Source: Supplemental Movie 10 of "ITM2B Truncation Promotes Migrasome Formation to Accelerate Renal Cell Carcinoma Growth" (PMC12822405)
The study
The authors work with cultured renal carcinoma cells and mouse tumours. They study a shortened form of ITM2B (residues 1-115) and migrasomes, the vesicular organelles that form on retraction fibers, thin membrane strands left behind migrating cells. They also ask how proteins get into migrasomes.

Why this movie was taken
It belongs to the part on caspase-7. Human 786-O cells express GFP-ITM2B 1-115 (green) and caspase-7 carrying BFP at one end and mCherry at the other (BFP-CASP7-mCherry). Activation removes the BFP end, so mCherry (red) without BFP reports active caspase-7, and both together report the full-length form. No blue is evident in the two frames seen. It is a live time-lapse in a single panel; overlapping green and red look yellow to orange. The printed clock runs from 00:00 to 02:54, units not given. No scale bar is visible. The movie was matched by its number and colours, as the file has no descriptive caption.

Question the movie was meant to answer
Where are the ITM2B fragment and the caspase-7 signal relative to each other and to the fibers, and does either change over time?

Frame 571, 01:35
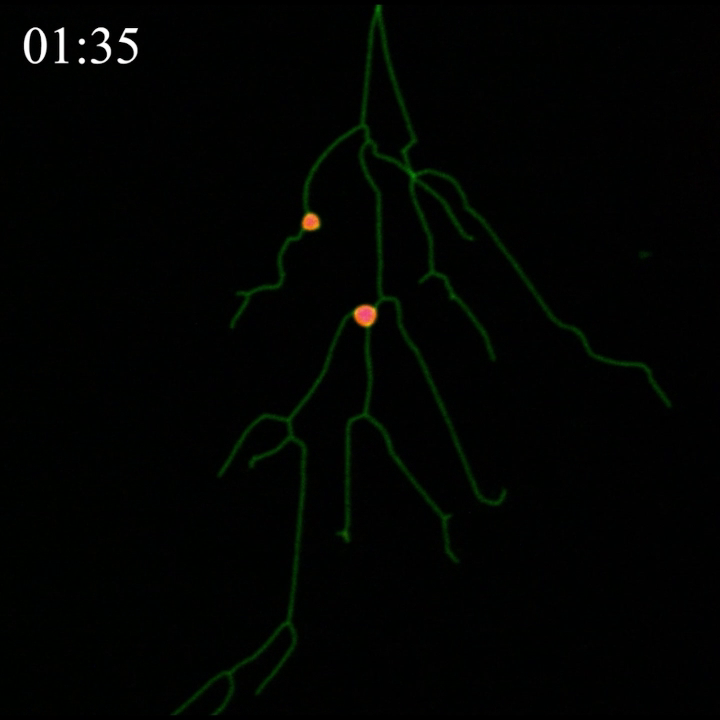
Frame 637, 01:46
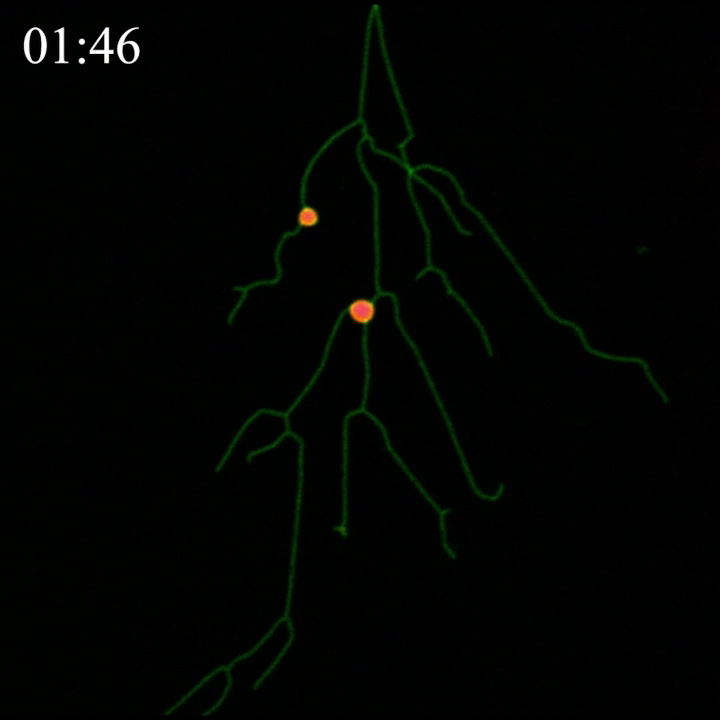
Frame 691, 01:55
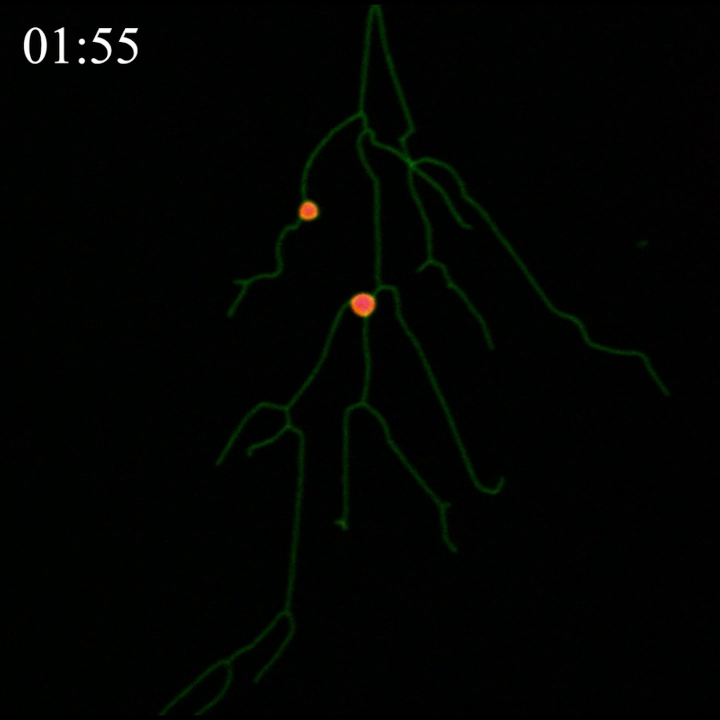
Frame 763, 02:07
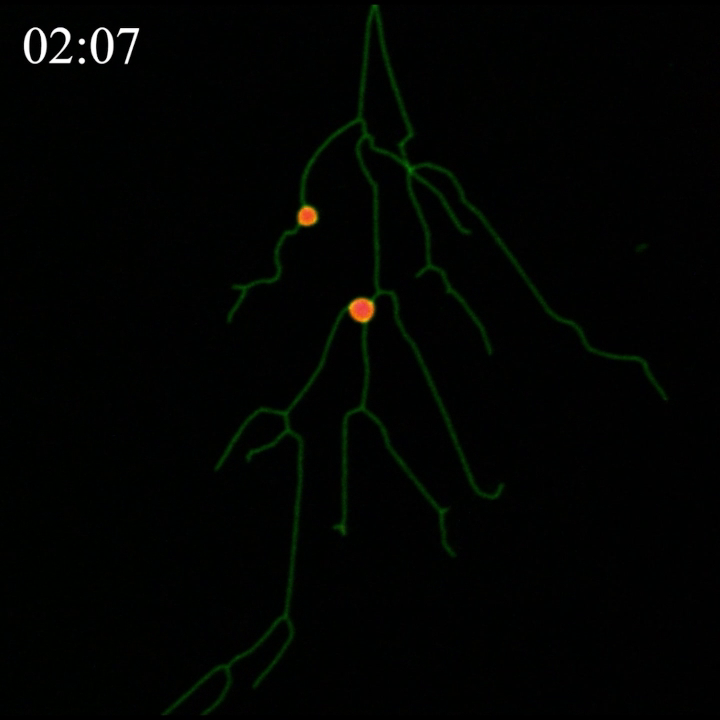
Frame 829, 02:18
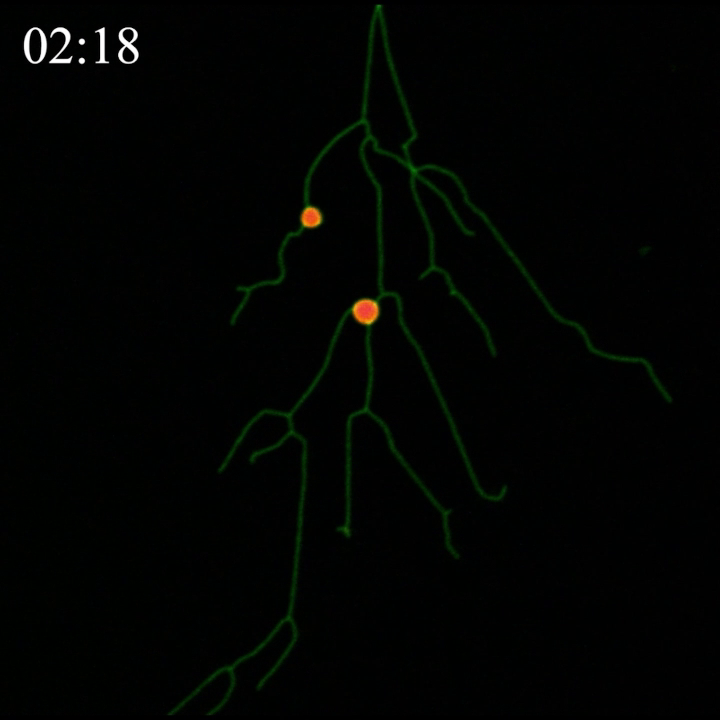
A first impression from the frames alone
BFP on caspase-7 falls late, in parallel and faster toward the end in two separate migrasomes while mCherry remains. Seen: BFP changes little overall from about 00:48 to 01:35. It then drops in both bodies to a small fraction by 02:54, at similar proportional rates and faster late on, while mCherry stays strong. By the notes' measurements, added volume would only about halve BFP, yet it falls five- to sixfold. Known: the reporter is designed to lose its BFP end on activation. Inference: caspase-7 may be processed locally in migrasomes after they leave the cell's rear, with cleavage feeding on itself. Against this, the synchrony in two bodies of different size also suggests a shared imaging cause. Bleaching that was earlier hidden by inflow of fresh protein could look delayed. mCherry is at the top of the display range, so no true ratio can be read.

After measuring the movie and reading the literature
Blue caspase tag fades as two migrasomes swell
In the two persisting, swelling vesicles of one movie, the displayed blue tag on caspase-7 fades six- to tenfold while the red tag stays too bright to measure, and thinning-out by swelling plus bleaching or a display cut-off explains this at least as well as local caspase activation.

The decisive tests, raw unclipped channels, a non-cleavable BFP-mCherry fusion, a caspase inhibitor and a change of exposure, cannot be run on this movie. The cause of the fading therefore stays untested.

Migrasomes are vesicles that swell on thin fibres left by a migrating cell. Five bodies here carry caspase-7 labelled blue at one end and red at the other. In 2 of 5, the two that persist and grow, blue falls while red stays at the top of the display range. The other 3 lose both colours; in the 2 that can be followed, blue and red go largely together.

The fall is real in the displayed pixels. Core blue drops from about 117 to 20 in one body and 65 to 6 in the other after 01:35. A bright green-only speck carries no blue, and fibre green falls only about 18% over the movie.

The claimed late speed-up is half right. Displayed blue falls along a straight line, with equal slopes before and after 02:15 in both bodies. Once corrected for swelling, however, total blue does drop faster in the last 26 minutes, to 0.38 and 0.32 of its value against 0.83-0.92 in each earlier interval. A subtracted blue black level would produce that, and small fading bodies hint at one, but offsets fitted separately to the two bodies disagree, 46 against 26.

The bodies more than double in volume. Dilution plus one shared loss of 0.8% per minute, plausible for bleaching, fits both, as does dilution plus an offset; simple straight lines fit slightly better than either. Movie 9, with no BFP by the paper's account, shows some blue, while Movies 6 and 11 show almost none.

Against a purely trivial reading, the blurred edge of the clipped red suggests that mCherry falls only 9-33%, where swelling alone should more than halve it. That rests on a simple model. If right, red caspase-7 keeps arriving, as the paper's sorting account would allow, or BFP is lost selectively. On-the-spot cleavage is weaker, since cutting frees BFP without extinguishing it.

The paper prints this series in Fig. 5H, crimson turning redder, without separate BFP panels or comment on the shift. The nearest precedent I opened is caspase-3 maturing inside platelet vesicles over days.

Verdict: the fading is real in 2 of 5 bodies of one movie. Dilution with bleaching or display scaling is likeliest; local self-feeding activation is neither shown nor excluded.

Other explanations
1. Local processing of caspase-7 in the migrasomes, with feedback (about 15%). FOR: reporter design; 2 bodies behave alike; red is held; volume-corrected loss is faster late. AGAINST: cutting does not extinguish BFP, so the freed piece must also leave or be destroyed; displayed decline is linear; the 2 other measurable bodies lose both colours together. Escape of BFP with red retained is conceivable because the p10 side binds ITM2B; the mCherry position there is inferred.
2. Bleaching without dilution (about 5%). FOR: about 175 exposures. AGAINST: volume more than doubles; volume-weighted blue rose 1.1-1.3x from 00:48 to 01:35, needing inflow that later stops.
3. Focus drift or blue rendering (about 10%). FOR: Movie 9, with no BFP by the paper's text, shows some blue (median 20-42 in bright red pixels in 4 of 5 frames sampled). AGAINST: Movie 6 (median 4) and Movie 11 (about -2) do not; in Movie 10 blue follows the caspase bodies, not GFP, and fibre GFP falls only about 18%.
The remaining 5% is unassigned.

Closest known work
Nearest opened: PMC10952732 (passages), a review reporting Böing et al.: large platelet vesicles hold procaspase-3 and active caspase-3, with the active form rising over 17 days of storage and caspase-9 present. Same: a caspase maturing inside released vesicles. Differs: caspase-3, platelets, days, not migrasomes. What would be left as new is live loss of the caspase-7 BFP end in migrasomes over about 80 min, and its cause is untested.
PMC12822405 (opened): same movie; active caspase-7 in migrasomes credited to sorting; no BFP time course.
PMC9950420 (opened, passages): two-stage migrasome swelling, nothing on caspases in the passages read.
PMC9023195 (opened, passages): migrasome rupture and release of contents.
PMC9786993 and PMC11081009: search abstracts only, not opened.

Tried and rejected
The first tracker lost the bodies (discarded; redone in 8). Edge analysis crashed in 13 and was redone in 18; fits crashed in 26 and were redone in 27. Checks opened controls; two extra folders of uncertain identity (other7, other11) were not used. GFP bleed-through and the codec colour mismatch were rejected as the source of the blue. Searches 21-24, 33, 34. Acceleration in displayed blue was rejected by equal slopes (36), but acceleration after volume correction was not rejected (18): it depends on whether a black level was subtracted. Not run because the data do not exist here: raw ratio, non-cleavable fusion, caspase inhibitor, exposure series.

